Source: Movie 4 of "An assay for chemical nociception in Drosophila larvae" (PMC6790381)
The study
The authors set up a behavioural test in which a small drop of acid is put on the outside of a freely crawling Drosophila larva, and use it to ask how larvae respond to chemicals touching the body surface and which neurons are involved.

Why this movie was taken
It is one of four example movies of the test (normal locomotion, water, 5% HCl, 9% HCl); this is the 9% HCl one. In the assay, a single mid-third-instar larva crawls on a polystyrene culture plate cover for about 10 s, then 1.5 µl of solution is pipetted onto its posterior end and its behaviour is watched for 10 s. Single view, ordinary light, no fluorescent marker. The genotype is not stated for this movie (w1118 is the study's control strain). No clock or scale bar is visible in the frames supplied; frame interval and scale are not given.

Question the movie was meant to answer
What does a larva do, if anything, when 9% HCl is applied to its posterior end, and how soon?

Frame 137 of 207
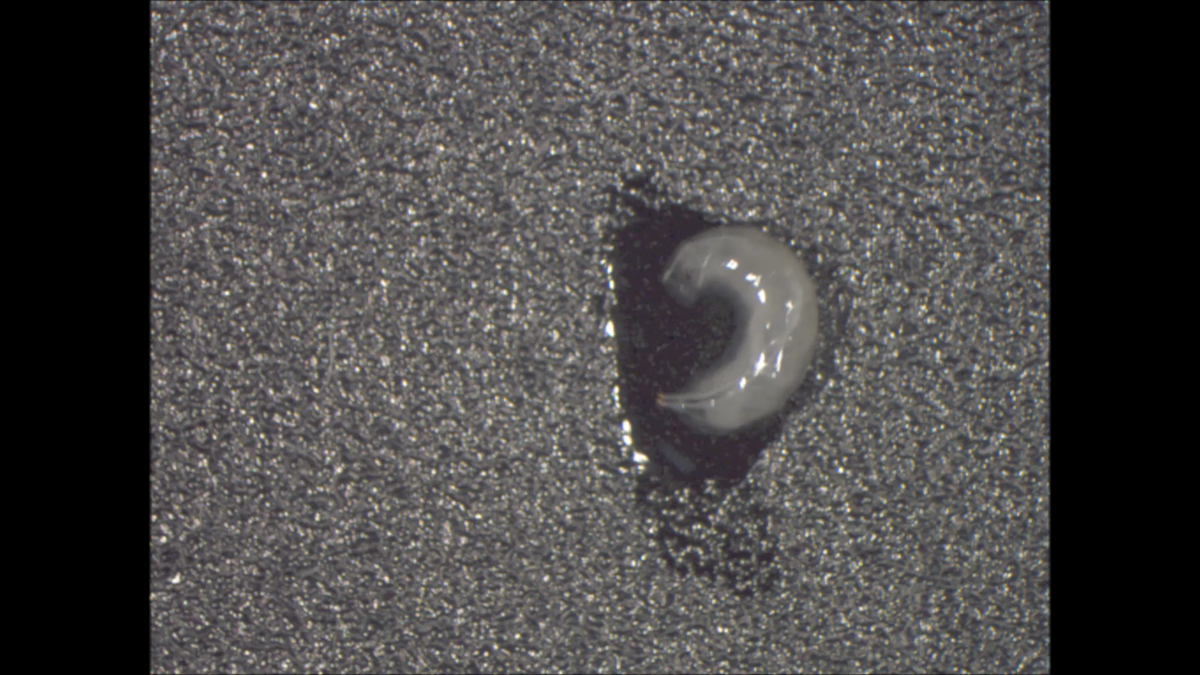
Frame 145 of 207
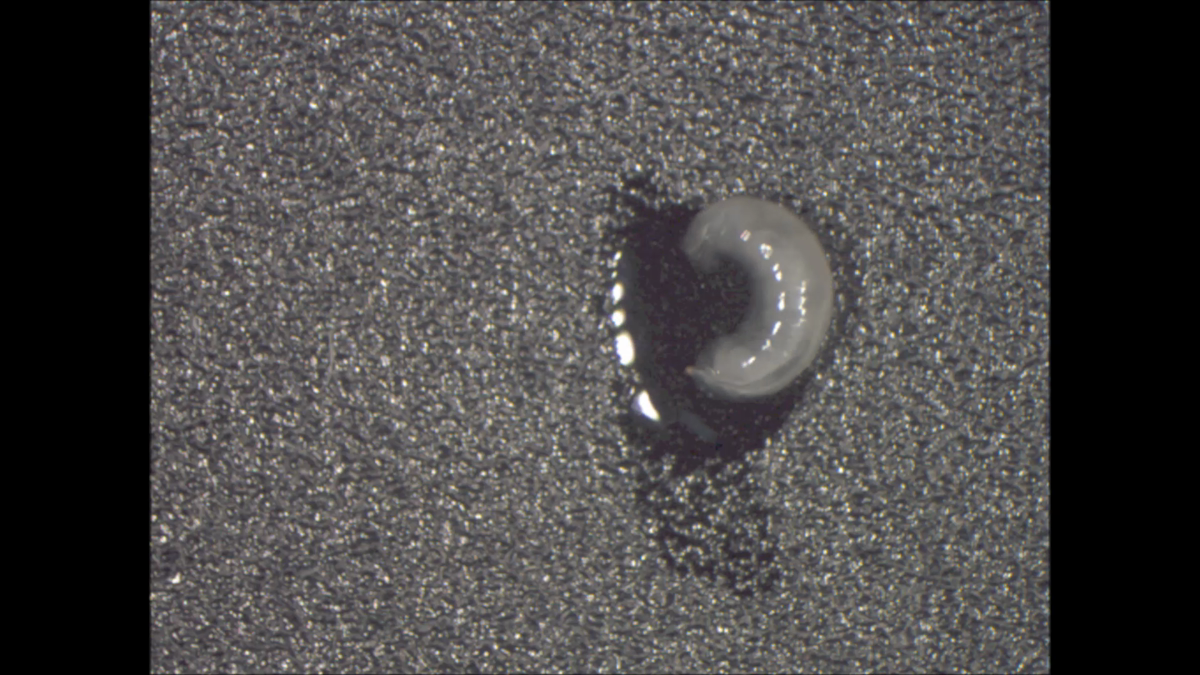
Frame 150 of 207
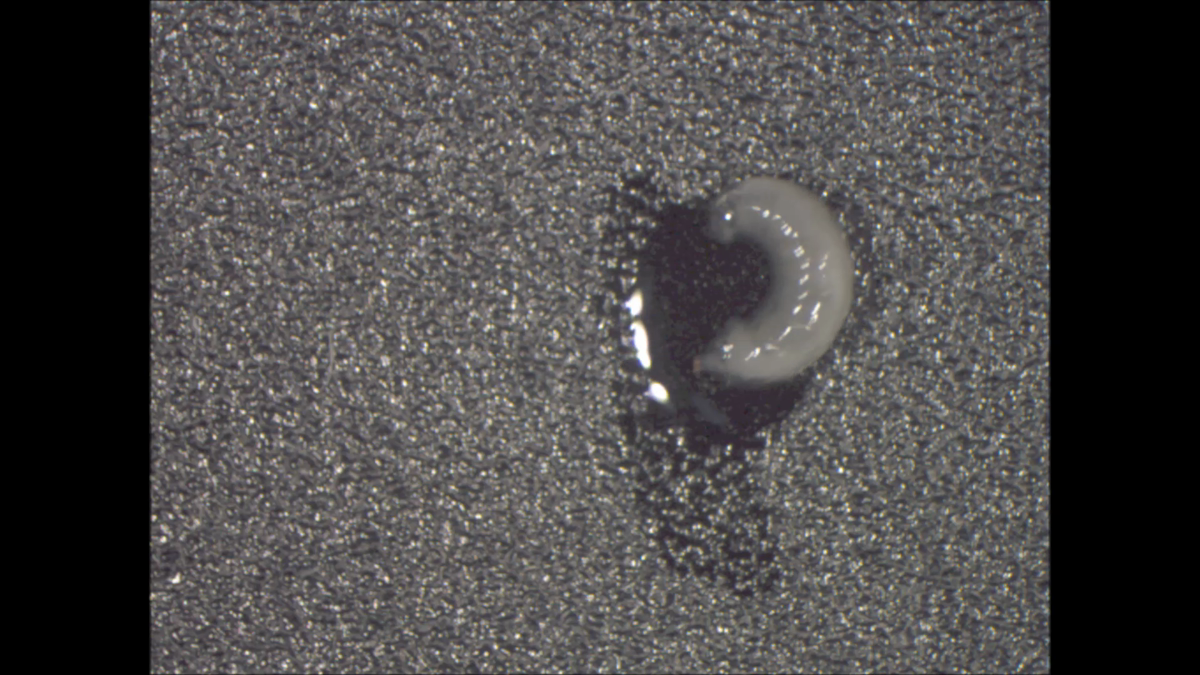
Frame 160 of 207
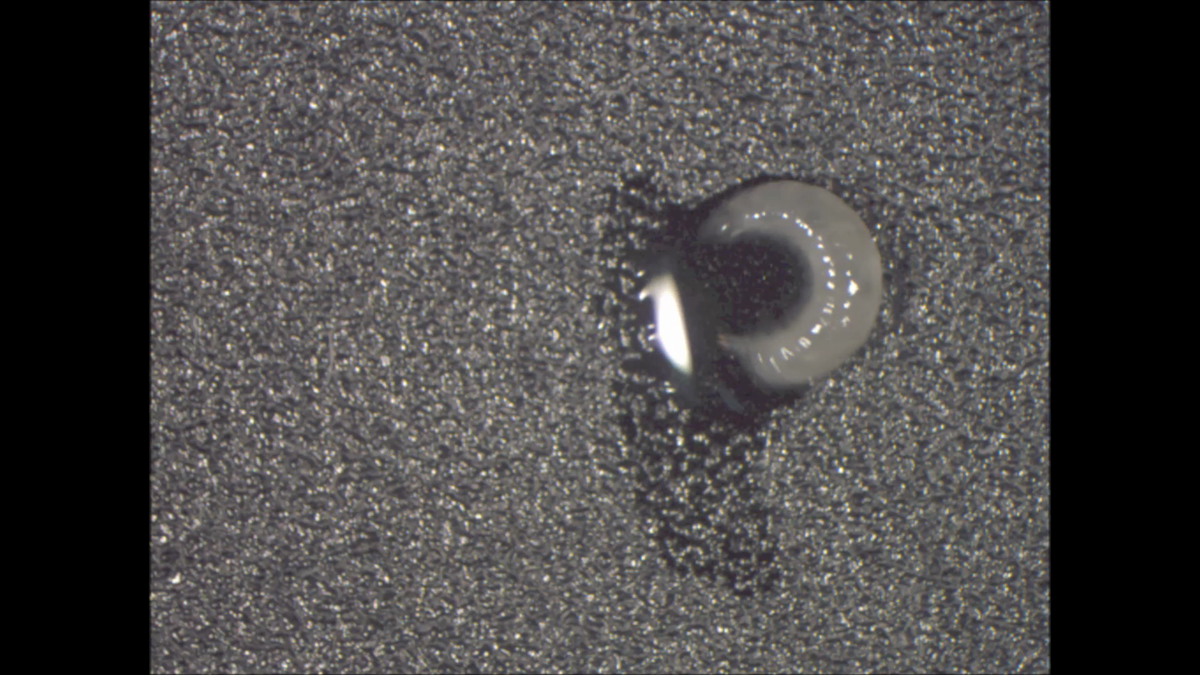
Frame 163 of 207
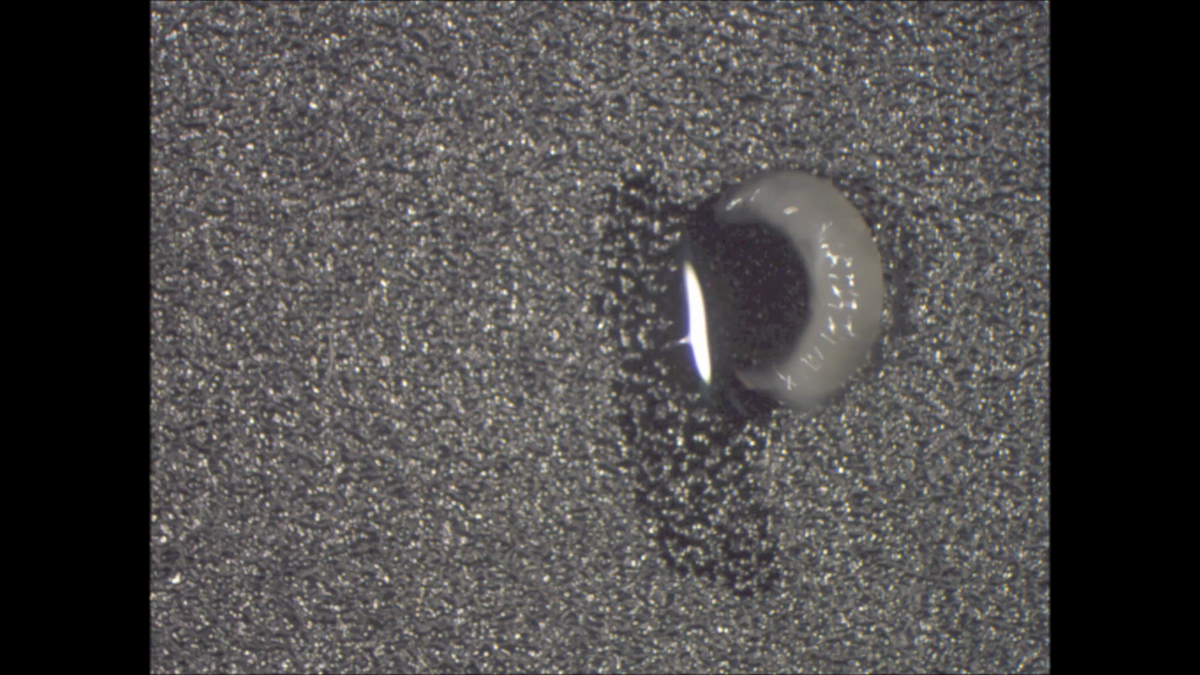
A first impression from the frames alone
Each roll seems to carry a headward step with partial backslide, like an inchworm superimposed on the roll. The notes describe a headward drift. Rough contact-sheet readings suggest it is stepwise. The midpoint between the head-side and tail-side extremes of the body moves headward between about frames 129 and 153, slips back slightly to about 163, moves headward again to about 182, slips back to about 194, then moves headward to about 203. The forward strokes span the retightening of the bend and the passage of the tracheae over the upper surface. The backslides coincide with the bend opening, when the tail swings out while the head end barely moves. My inference is that the head end acts as a partial anchor, so opening and closing the C once per turn ratchets the animal headward as well as sideways. Such a step would let rolling also move the animal along its body axis. Asymmetric tension in the drop, or the tail's own shape changes shifting the midpoint without net body movement, could produce part of the pattern.

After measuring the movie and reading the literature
Rolling larva also shifts headward in steps
While rolling away from strong acid, this one fly larva also moved headward in steps in two of its three measured turns, slipping back slightly each time its C-bend opened, but the only other rolling larva filmed showed no reliable headward gain.

The deciding test, repeating this in many larvae rolling without liquid, cannot be run on these movies, and the one partial test available came out against a general rule: the only other rolling larva (5% HCl) had no reliable headward gain.

A larva that rolls to escape is usually thought of as moving sideways. The first reader suspected that this one also inched headward once per turn. I segmented it in every unique frame and followed its centroid and its head-side and tail-side limits along the starting body axis.

In this animal the steps are real. From frame 128 the centroid goes headward about 64 px, slips back 12, goes headward 45, slips back 13, then headward about 31, against half a pixel of resting noise; the extended larva is about 290 px long. It slipped tailward in 4 of 4 openings of the C, the last cut short. In the three fuller ones the tail side swung back 31-43 px while the head side stayed within 7. Stripes and belt texture crossing the back put one opening in about every turn.

The headward gain is less regular. Between matched open frames it is -3, +48 and +32 px, so 2 of 3 turns; the first turn, which the reader left out, has none. Tilting the axis by 10 degrees leaves the sign of the two gains but cuts them to +31 and +11 or raises them to +63 and +53. In the animal's own changing frame the gain remains.

The anchored ratchet fares poorly. Some 42 px were gained at steady extent, both limits advanced together at 169-182, and the head side slid sideways throughout. The link between opening and slipping is weak in the first half of the bout (r=-0.25) and strong only in the second (-0.75).

In the 5% larva the centroid slipped in 2 of 3 openings and advanced in 1 of 2 closings, with net changes of +7 (-6 to +17) and -13.5 px, and its head side moved too. The water larva did not roll in the frames viewed.

What is seen is a once-per-turn loosening with a slip, and a headward gain in one of two rollers. The cause is untested: uneven grip, leftover crawling effort, or the carried drop, for which my test was inconclusive.

The source paper plots only whether and when larvae roll. The nearest paper I opened, on muscle timing in rolling (PMC13615696), gives no axial step in the passages read; two key kinematics papers were not opened. This is a modest lead.

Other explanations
1. Head-anchored inchworm ratchet (the reader's). For: head side still within 7 px in the three fuller openings; headward in 3 of 4 closings. Against: no gain in turn 1; +42 px gained at steady extent; both limits advance together in 169-182; head side slides laterally; 5% larva has no quiet head side and no reliable gain. About 0.12.
2. Residual forward crawling on top of the C-bend ('bend + crawling', PMC5869015). For: pulsed, headward, such a state is described. Against: no travelling segmental wave was resolved (not specifically tested); steps share the roll timing. About 0.12.
3. Oblique rolling or wrong axis. For: the C normal swings about -7 to +16 degrees and the gain shrinks to +31 and +11 px at 18 degrees. Against: pre-roll PCA gives 9-10 degrees, and the gain remains in the body frame. About 0.08.
4. Capillary pull by the asymmetric drop. For: it is carried throughout. Test inconclusive: the pool measure was confined to a zone around the body, best correlation -0.39 at lag -2. About 0.05 as sole cause; cannot be excluded as a contributor.
5. Segmentation or repeated-frame artefact: unlikely after drift, hull and eroded-mask checks. About 0.03.

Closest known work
Nearest opened: PMC13615696 (passages). Muscle activity in rolling travels round the circumference almost together across segments, peaking in the inner C-bend, 1.6-1.7 s per turn. Same: C-bend roll cycle. Differs: larvae under a coverslip, no axial displacement in the passages read. What is left as new: an axial slip tied to bend opening, and a stepwise headward gain in 2 of 3 turns of one larva.
PMC5869015 (passages): C-bend, roll, 'bend + crawling'; curvature along the inner C over roll bouts. Differs: no axial step per turn in the passages read.
PMC11357356 (passages): crabspeed, curvature, roll-to-crawl transition. Differs: no axial component within a roll cycle in the passages read.
PMC10499525 (passages): review; cites He 2022 and Cooney 2023 for rolling.
PMC11265794 (title and opening only): ground reaction forces in crawling.
Cooney et al. 2023 and Liang et al. 2025 were seen only as citations and not opened; they could contain relevant kinematics.

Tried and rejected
Fixed-threshold segmentation leaked into the background; replaced by a classifier. Midline ends and chord yaw were too noisy because dim tips drop out of the mask. Pool-lag test inconclusive (an earlier version failed). The 5% kymograph lacked clear stripes, so roll phase there rests on texture seen by eye. The water larva was tracked only coarsely, so no stride length is claimed. My earlier wording that the axial swing 'repeats' in the 5% larva was too strong and is narrowed to 2 of 3 openings and 1 of 2 closings.

